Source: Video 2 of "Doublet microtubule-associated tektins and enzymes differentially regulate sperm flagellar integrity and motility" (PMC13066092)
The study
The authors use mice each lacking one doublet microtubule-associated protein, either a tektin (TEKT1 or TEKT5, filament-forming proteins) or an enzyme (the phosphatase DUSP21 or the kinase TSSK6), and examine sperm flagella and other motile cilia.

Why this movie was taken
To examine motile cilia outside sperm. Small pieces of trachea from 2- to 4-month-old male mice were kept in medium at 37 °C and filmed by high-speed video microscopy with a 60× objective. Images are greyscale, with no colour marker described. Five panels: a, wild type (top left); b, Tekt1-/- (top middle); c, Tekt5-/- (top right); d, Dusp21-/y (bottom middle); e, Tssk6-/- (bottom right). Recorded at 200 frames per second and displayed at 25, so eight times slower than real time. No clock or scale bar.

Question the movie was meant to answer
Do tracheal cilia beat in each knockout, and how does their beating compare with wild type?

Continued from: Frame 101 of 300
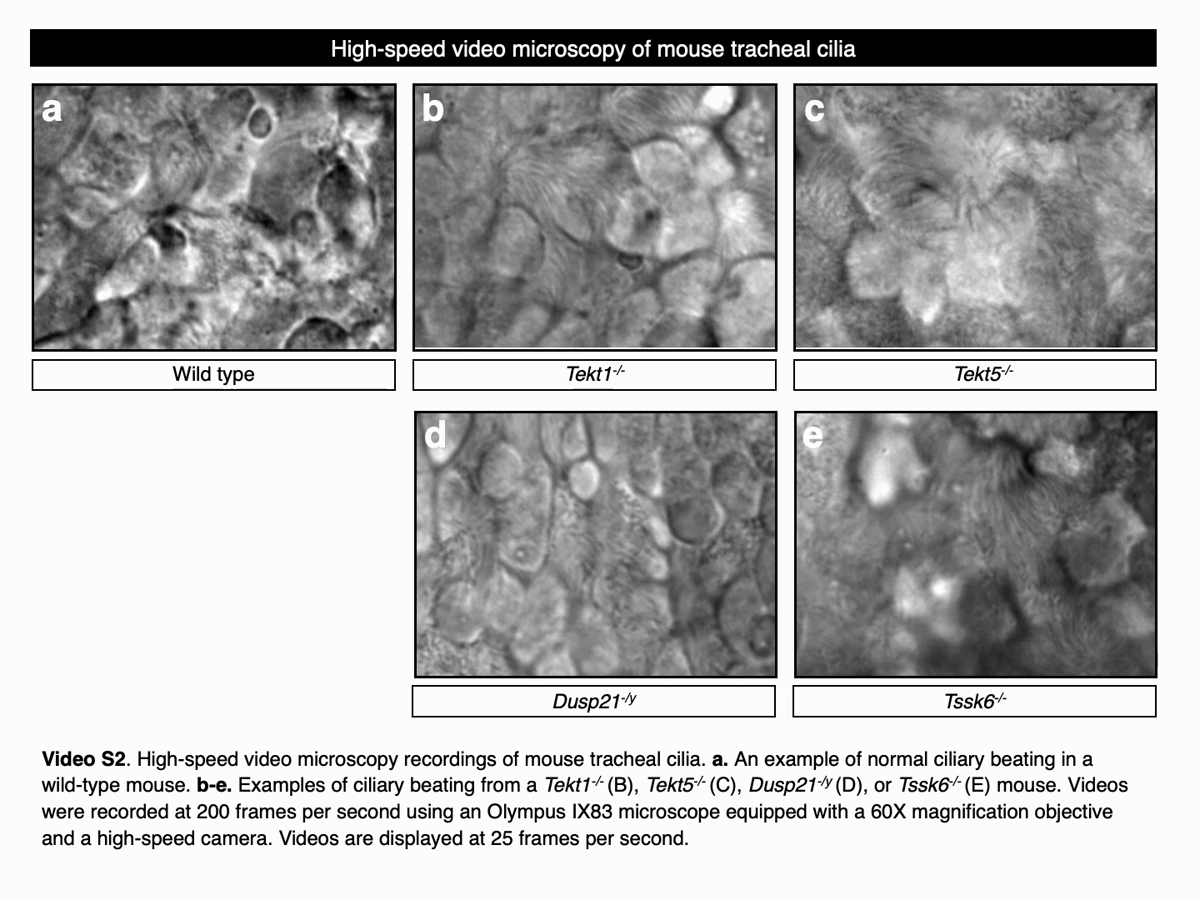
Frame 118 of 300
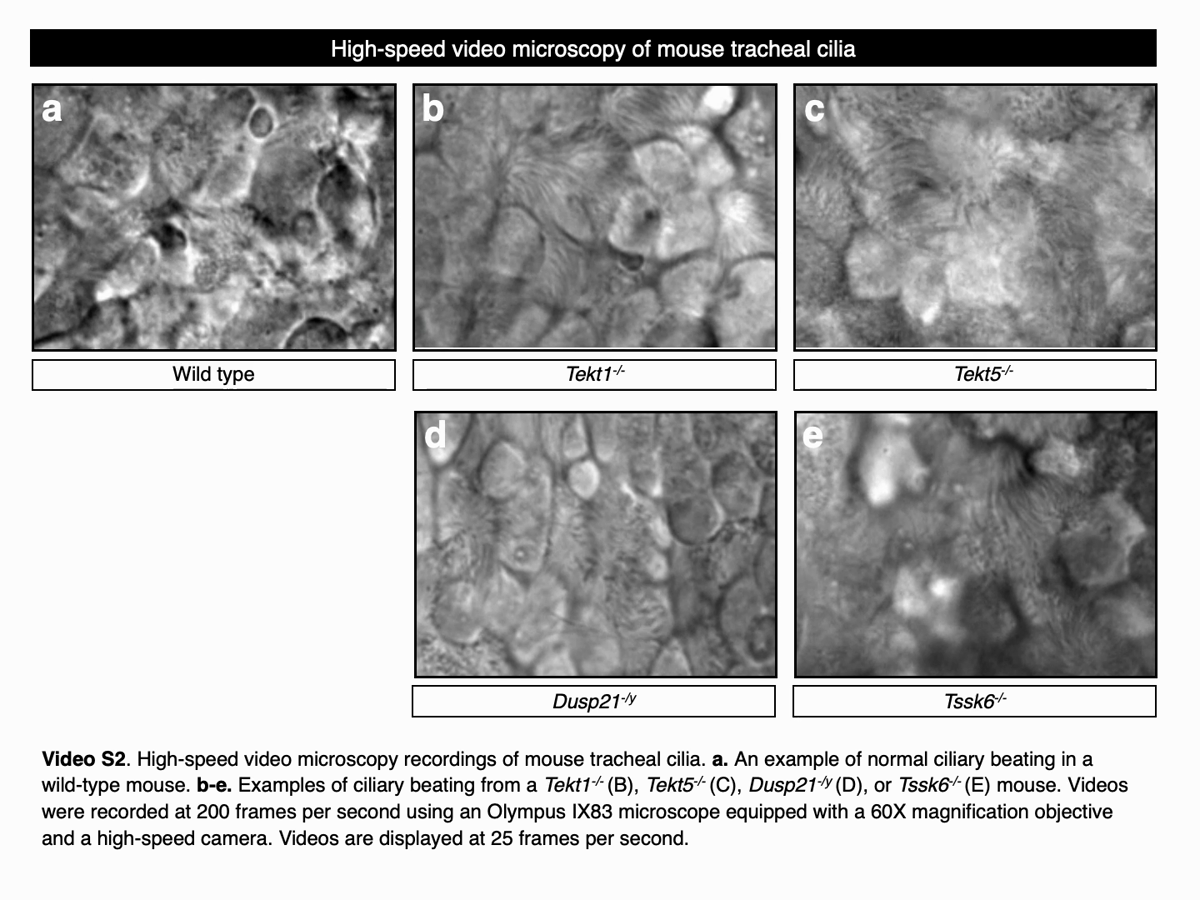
Wild-type cilia rise into the end-on posture on two cells in turn, and here a posture repeats. On the upper cell, streaks lying across the surface give way to dots about midway through these 65 ms. On the small round patch nearer the centre, a cluster of dots emerges roughly 10 ms later and sharpens to the end. Each tuft rises almost as a unit, as expected if its cilia are hydrodynamically coupled. Both patterns closely match those near frame 26, about 350-370 ms ago, which gives a cycle near 2.8 Hz. The fainter dots at the round patch in between suggest that its cilia pass through vertical twice per cycle.

*Tekt5*-/- cilia leave their near-pause: the dark focus disperses and the dark hairs on the central cell fade, consistent with a turning point. In *Tssk6*-/-, a patch of dots replaces hairs at one side of the sheaf, probably cilia risen end-on. *Dusp21*-/y dots withdraw to the edge of the central tuft and vanish, while the lower tuft curls into nested arcs. The main *Tekt1*-/- tuft keeps nearly the same arcs.

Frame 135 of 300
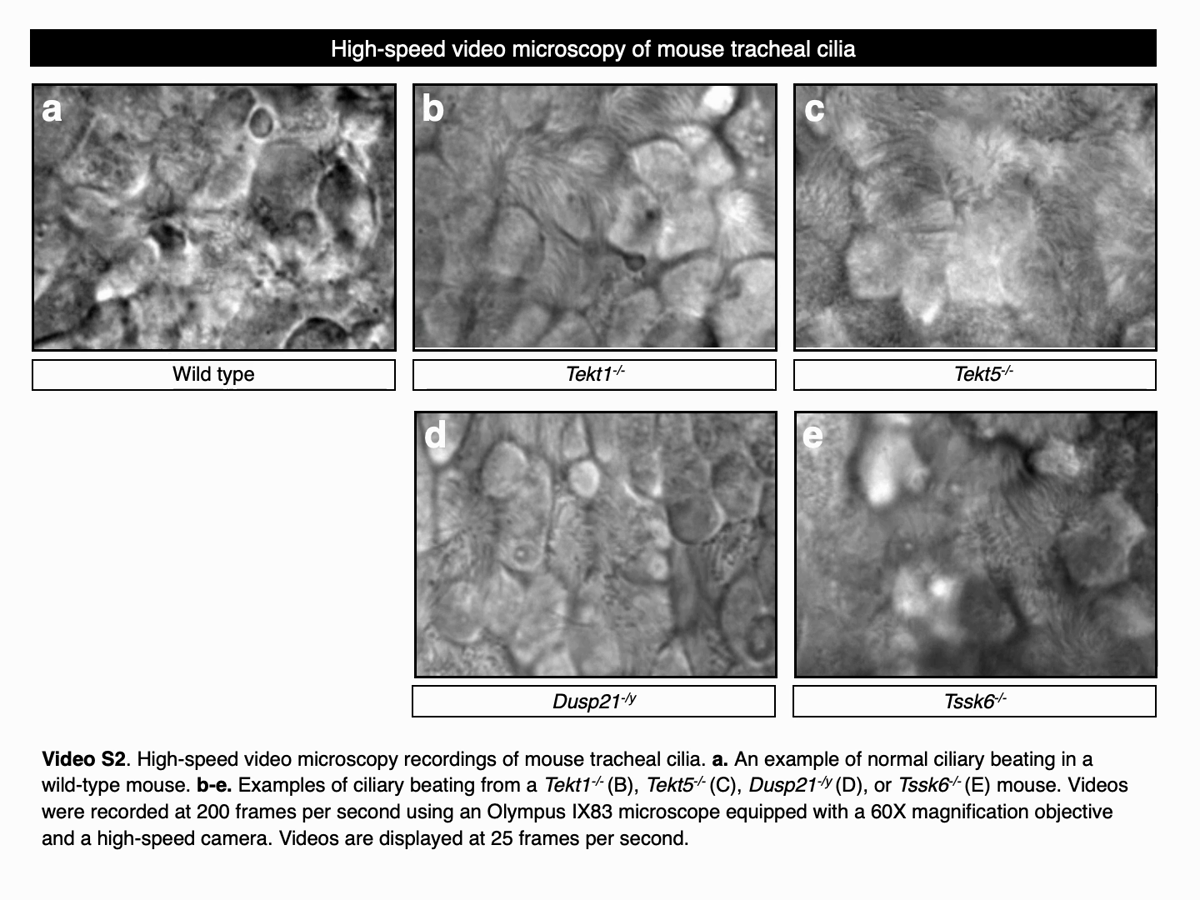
Wild-type cilia drop out of the raised posture quickly. The round cluster of dots on the small central patch is distinct at first, fades within about 35 ms and is gone by about 60 ms, leaving fine slanting texture. A brief end-on phase fits cilia swinging through vertical rather than stopping there. A densely speckled cell beside the upper tuft, however, has kept exactly the same dots since the first frame. Those dots are not a stroke phase and may be ciliary bases, short surface projections or cilia that do not beat.

*Tekt5*-/- cilia regroup after dispersing: dark, parallel hairs gather beside the central cell, and a thin bundle comes to lie across the small domed cell. The *Tssk6*-/- dots spread across the middle of the sheaf as short, broken streaks, probably because these cilia stand out of the image plane. *Dusp21*-/y dots return in the side gap about 250 ms after they stood there near frame 73, so that small tuft may beat near 4 Hz. *Tekt1*-/- cilia in the main tuft change subtly, and two other hair-like patches near the brightest cells have not moved at all so far; whether these are immotile cilia or fixed surface structure is unclear.

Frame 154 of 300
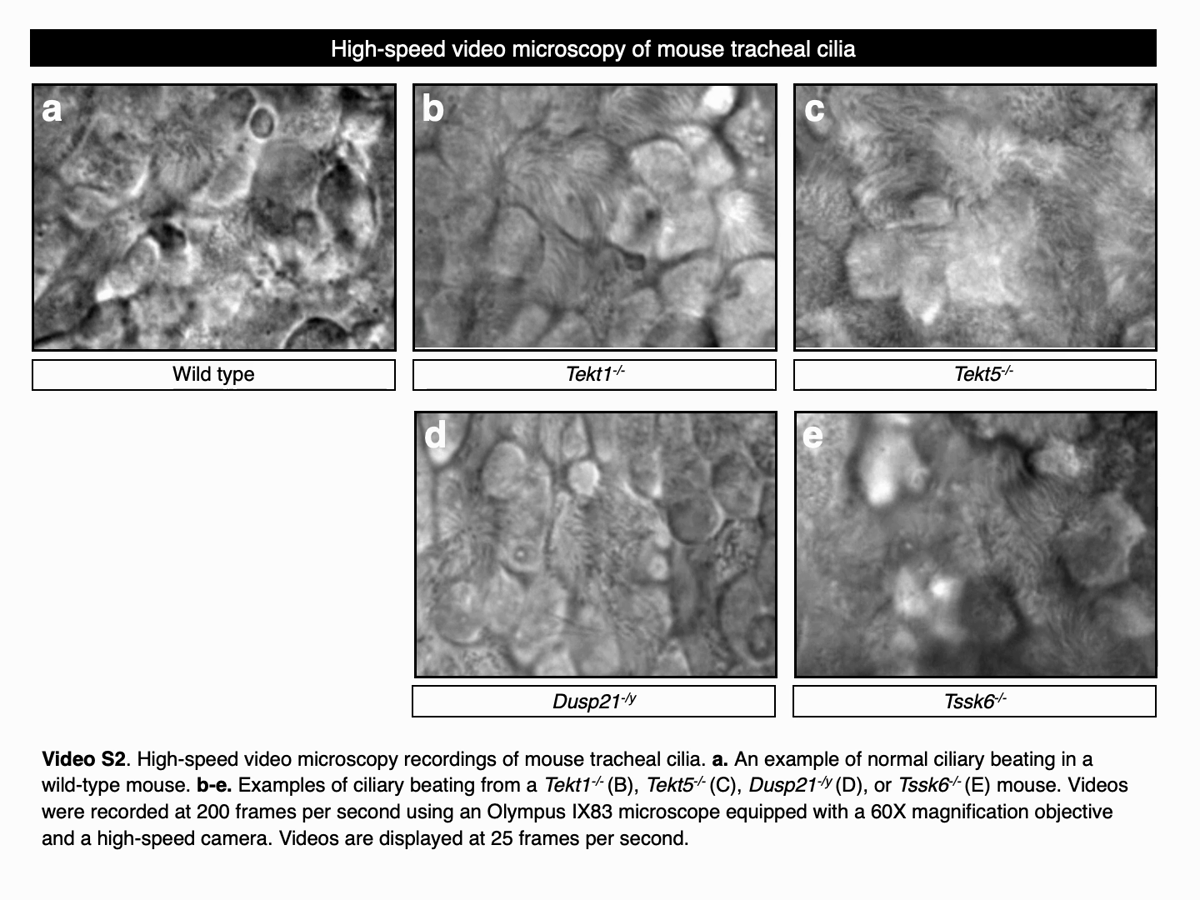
Wild-type cilia on the upper cell beside the ring-shaped profile leave their raised posture and bend over together. Their dark speckle persists for about 30 ms, turns into curved, parallel hairs within the next 20 ms, and then opens into a fan that changes little for the rest of the interval. A fast bend followed by slow change suggests a stroke nearing its turning point, although the direction of the power stroke is unknown. The same fan lay on this cell about 345 ms ago, near frame 67, consistent with a cycle near 2.8-2.9 Hz.

*Tekt1*-/- cilia now sharpen into long, wavy arcs across the neighbouring cell, clearer evidence of bending than before. *Tekt5*-/- cilia shift from parallel hairs beside the small domed cell to a bundle along its edge. *Dusp21*-/y cilia lengthen into a downward fan, and *Tssk6*-/- dots give way through straighter hairs to a broad, wavy sheaf. Coordinated bending persists in every genotype.

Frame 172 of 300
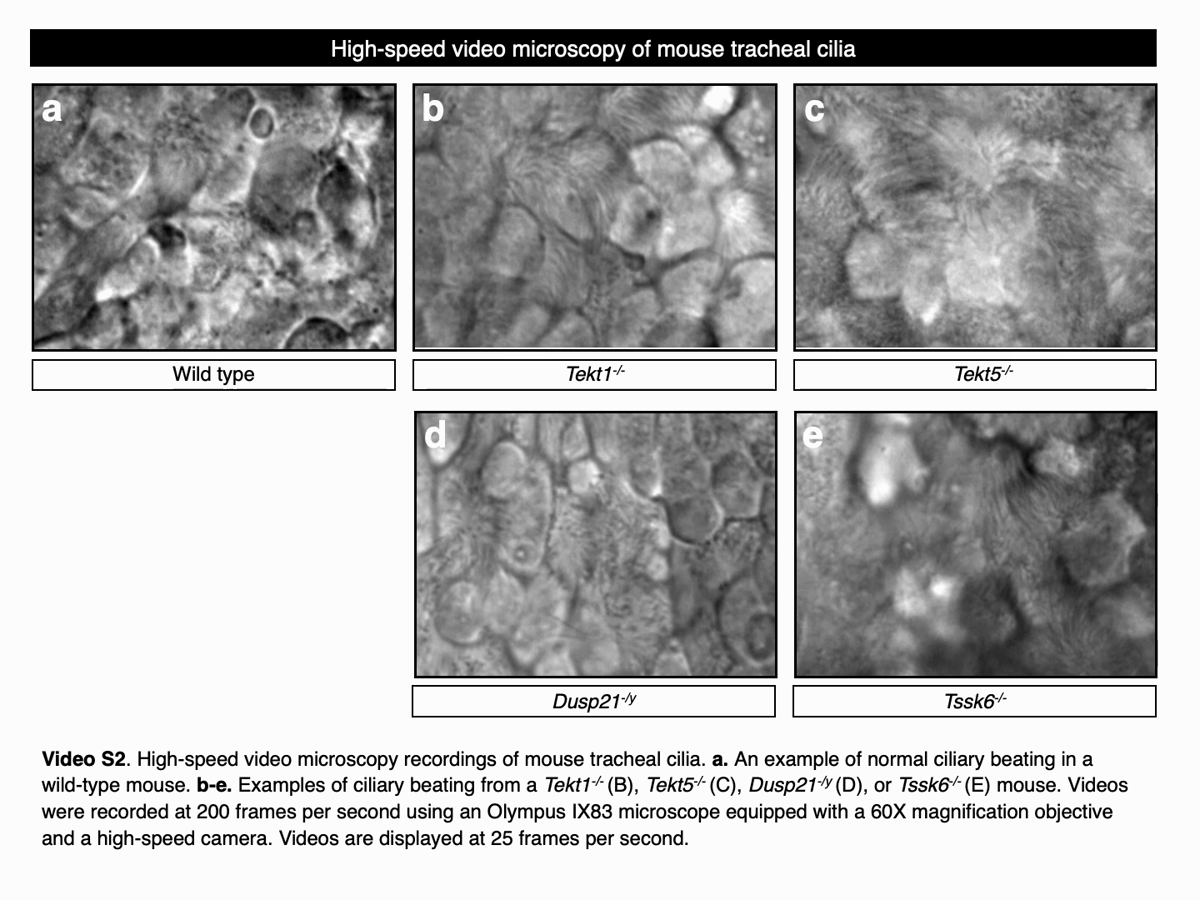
*Tekt5*-/- cilia sweep back over the small domed cell, so without TEKT5 the bend still reverses. For the first 30 ms or so the cell stays outlined by a bundle along its edge. Dark hairs then spread across it, and by the end they form nested, parallel curves while a tuft above fans out from a crest. This cell was swept over, cleared and is now covered again. Its uncovered posture at the start of the interval repeats the one near frame 63, about 360 ms earlier, so this tuft probably beats near 2.8 Hz, as wild type does.

*Tssk6*-/- cilia pass from a wavy sheaf through straighter, downward-running hairs to a curved fan, and the straighter posture repeats one seen about 590 ms ago, near frame 15; that suggests a slower beat of about 1.7 Hz. In *Dusp21*-/y, the fan shortens and dots begin to cover one edge of the small round cell. Wild-type cilia on the upper cell lose their open fan and lie as finer streaks, while slanting streaks strengthen on a lower cell. *Tekt1*-/- cilia redirect only modestly around the cell junction, leaving their amplitude unresolved.

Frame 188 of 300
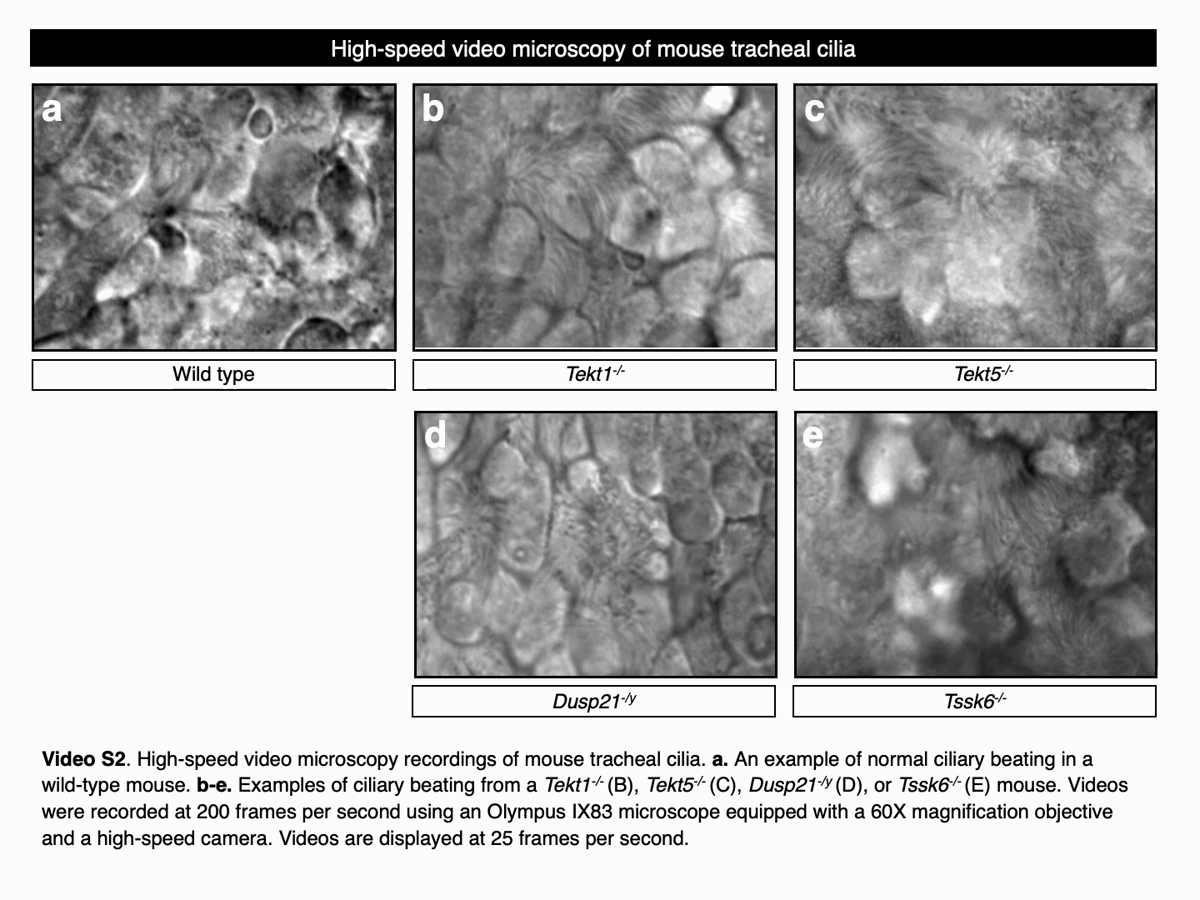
*Tekt5*-/- cilia repeat a sequence seen earlier, so their beat is cyclic without TEKT5. The dark bundle above the small domed cells curls into a compact arc, then opens over about 40 ms into long, nested hairs, while the crest beside it loses its sharp fan and a short bundle lies over the central cell. The posture at the end repeats the one near frame 95, about 370 ms ago, which gives a rate near 2.7 Hz, the same as the cycle in wild-type tufts.

Wild-type cilia on the upper cell pass from fine streaks to speckle, while dark hairs gather and radiate beside the small central cell, so neighbouring tufts again differ in phase. *Dusp21*-/y cilia in the central gap shift from fanned hairs to sharper dots, probably rising end-on. *Tekt1*-/- cilia spread modestly from their junction, and the *Tssk6*-/- fan softens slightly while keeping its alignment.

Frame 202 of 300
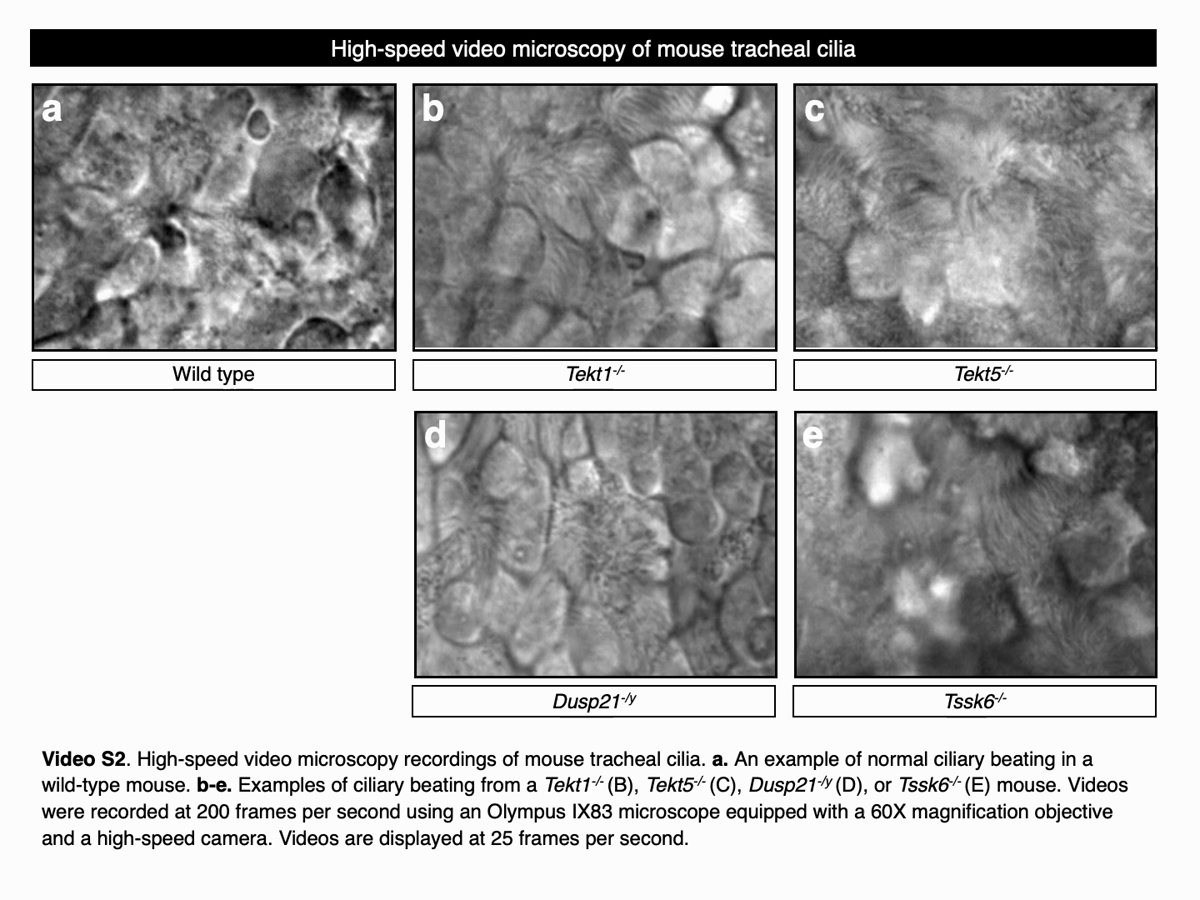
Wild-type cilia on the upper cell beside the ring-shaped profile return to the raised, end-on posture and complete another full cycle. Over these 55 ms, curved hairs sharpen and then become crisp dots, mostly within the last 25-30 ms. This cell went from dots to bent hairs, an open fan, then streaks, and dots now return roughly 350-370 ms after they appeared before frame 118. With the similar return after frame 26, that makes a steady rate of about 2.8 Hz, far below the roughly 20 Hz usual for wild-type mouse trachea (PMC12566158). The *Tekt5*-/- tuft has nearly the same rate, so the slowness probably comes from the preparation rather than from losing TEKT5.

*Tekt5*-/- cilia tighten from long, nested hairs into short arcs, with bent hairs over the central cell. *Tssk6*-/- cilia sharpen into a wavy, aligned sheaf, *Dusp21*-/y dots partly give way to slanting streaks, and *Tekt1*-/- arcs change modestly.

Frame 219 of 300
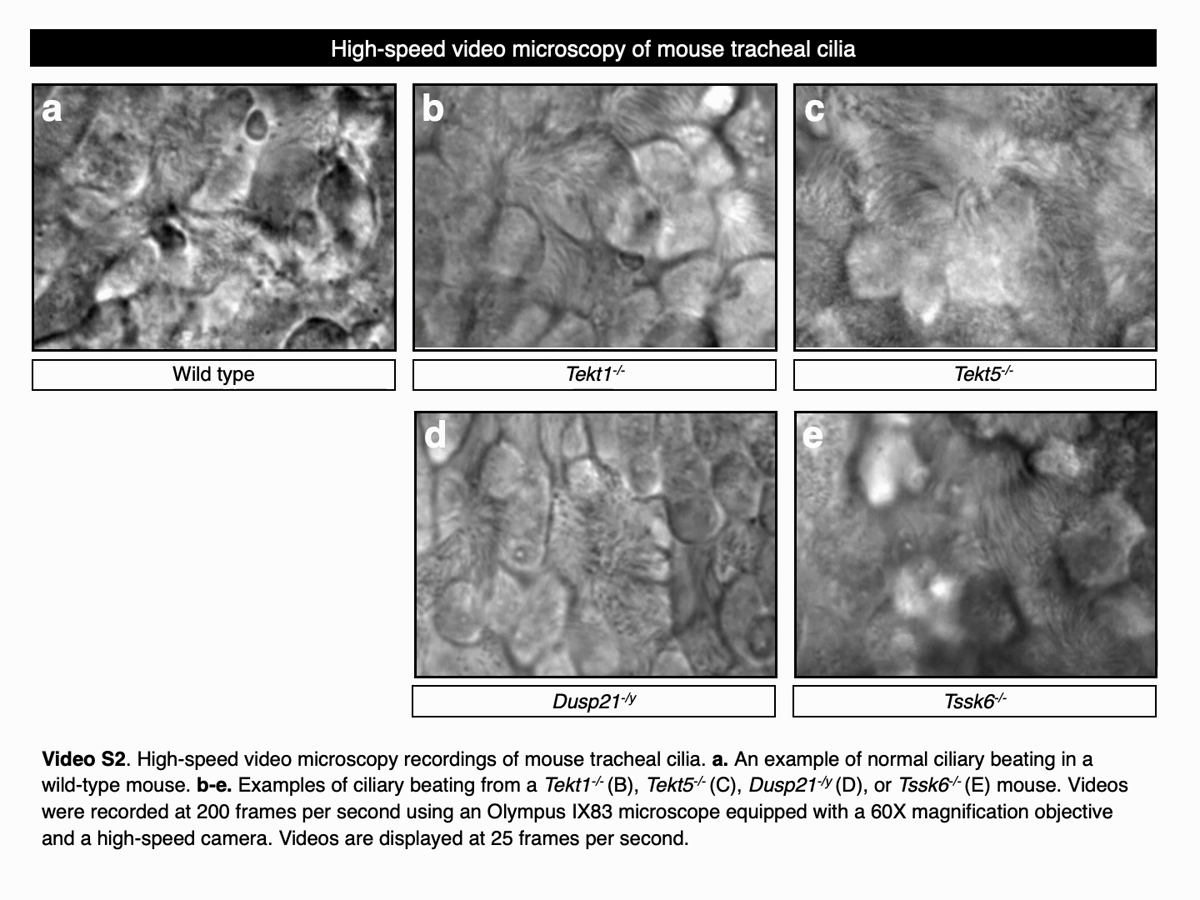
Wild-type cilia on the upper cell beside the ring-shaped profile swing down out of the raised posture again. Their dots last about 25 ms, then turn into curved hairs within roughly 15 ms and end as a paler fan of streaks, while the densely speckled cell beside it stays unchanged, as it has throughout. This repeats the departure that followed the dots near frame 118, about 350-360 ms earlier, so arrivals and departures give the same cycle of about 2.8 Hz and the beat is regular.

*Tekt5*-/- cilia lengthen from short arcs into nested, curved hairs, with bent hairs still over the central cell. *Dusp21*-/y cilia in the central gap spread as darker, radiating streaks, much as at the start of the recording, and dots still cover part of the small round cell. *Tekt1*-/- hairs become crisper as they fan from the junction, and the *Tssk6*-/- sheaf straightens slightly. Dynein-driven bending continues in every genotype.

